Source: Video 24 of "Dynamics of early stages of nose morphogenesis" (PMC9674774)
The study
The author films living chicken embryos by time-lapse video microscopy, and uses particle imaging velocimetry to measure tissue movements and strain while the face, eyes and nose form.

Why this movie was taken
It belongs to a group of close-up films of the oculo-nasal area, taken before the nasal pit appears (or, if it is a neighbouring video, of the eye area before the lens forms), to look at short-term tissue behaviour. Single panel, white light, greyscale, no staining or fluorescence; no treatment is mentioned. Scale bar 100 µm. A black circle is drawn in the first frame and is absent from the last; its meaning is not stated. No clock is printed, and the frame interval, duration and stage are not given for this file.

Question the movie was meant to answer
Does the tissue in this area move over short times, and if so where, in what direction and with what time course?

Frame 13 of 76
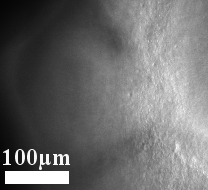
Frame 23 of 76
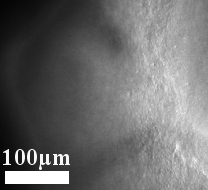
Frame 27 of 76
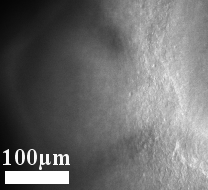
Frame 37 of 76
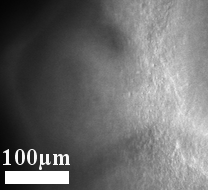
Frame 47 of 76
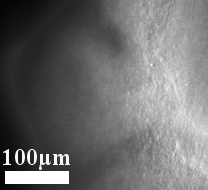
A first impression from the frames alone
The ridge tightens into a thin straight line lying close to the shortening axis, like a taut cable and unlike a compression buckle. Seen: the crest is diffuse or irregular before the event, becomes a narrow line from about frame 26, is thin and nearly straight at frames 33-37, and later breaks up. It runs closer to the line joining the two dark creases, the main shortening axis, than across it. Established: compression folds normally form across the shortening direction, whereas tension lines run along the pull. Inference: the ridge may carry or mark tension, which weakens the buckling explanation in the notes. It may be a supracellular actomyosin cable, or a tissue edge pulled taut from beneath.

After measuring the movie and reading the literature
Tissue twitch makes an existing ridge clearer
In one brief contraction in one chick embryo, a ridge already present beside the forming eye becomes somewhat stronger in contrast and straighter in its middle part, but nearby tissue is squeezed across it as well as along it, so the film does not show that it is a taut cable.

The tests that would decide whether this ridge is a cable, namely myosin imaging, cutting and surface height, cannot be made on this film. What follows concerns one ridge in one twitch of one embryo.

Tissue beside the forming eye contracts quickly from about frame 24, peaking near 30-32, and converges on the circled patch. The paper reports such twitches and says they flex the surface (Fig. 11).

The reader saw an oblique ridge become a thin straight line. This is partly right. The ridge is there from frame 3 and does not become narrower. Its contrast rises about 20% over the frames just before the twitch, but frame 4 is as strong. Its middle part straightens by about 0.5 pixel, less than a micrometre, slips back in part at 40-46, and is straight again to the end. Some tracing settings show no straightening. Among 319 overlapping comparison lines elsewhere, 10 strengthened as much, 63 straightened as much and none did both. A small local change is therefore likely.

The tension argument is weaker. On a wide scale the shortening axis at the peak lies within about 6-11 degrees of the ridge, as the reader thought, and tissue just left of it shortens mainly along it. But inside the circle shortening is about equal along and across (2.7% and 2.8%), and in the ridge box, when the line is straightest, more is measured across (4.3%) than along (2.3%). Noise in that box reaches 1.8% across, so only the qualitative point is used: tissue on the left moves towards the ridge and tissue on the right moves slightly towards it or stays. A compression crest is not ruled out by this geometry. A passive line pulled taut is disfavoured, since the zone shortens lengthwise.

Why the ridge looks different is untested. Warping the earlier image by the measured motion does not reproduce it, and blur makes it fainter. Flexing under contrast-enhancing slit light is plausible, but a brightness profile across the ridge showed only small changes and a slow drift, giving no support.

The one comparable film, Video 23, shows no such line by eye. Where tension cables are established, as in the fly salivary placode, smooth borders came with myosin and recoil after cutting. Here the evidence stops at a small change in an existing line during a known twitch.

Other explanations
1. True compression crest or buckle along the ridge, about 20%; overlaps the first. For: both sides converge on it, local shortening is across it at 34-45. Against: ridge predates the twitch, wide-field shortening is nearer along it at the peak, no height data, no shading step.
2. Active contractile supracellular cable, about 8%. For: wide-field axis within 6-11 deg at 28-34; tissue left of it shortens mainly along it; middle segment straightens. Against: local shortening across is equal or larger; the straighter state persists after along-ridge shortening relaxes; no molecular or cutting test.
3. Passive taut line, about 2%. Against: the ridge zone shortens 2-3% lengthwise at 28-34, while a line pulled taut should not shorten.
4. Focus change or tracing noise, about 15%. For: early contrast equally high; setting-dependent straightness; 63 of 319 placebo lines straighten as much. Against: blur weakens and does not straighten the ridge, and 0 of 319 placebo lines match both changes.

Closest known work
Nearest: PMC9674774 (source; passages and Figs 7-12b listed above opened). Same: the twitch, its flexing of the surface, and the general idea of tension lines in furrows. Left as new: only the measured change of this one ridge and its local strain. PMC3562440 (passages opened): fly salivary placode border is smooth, has a myosin cable and recoils when cut; there tension is tested. PMC4784948 (passages opened): superficial contraction bends mouse ectodermal placodes, with recoil; its nasal epithelium did not recoil. PMC12448320 and PMC5561127: search openings only.

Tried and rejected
My first draft called this an artefact; withdrawn, because the placebo test shows a local change and the shading test does not show a lighting cause. First dense tracking gave no output; replaced by flow, affine registration and patch matching. Failed scripts: checks. Narrowing rejected. Full-length straightness dropped because the trace flips at the lower end. Lengthening along the ridge after the twitch (+4.9% at 70-75) not kept: the wide box gives about 0% and patch matches are weak.

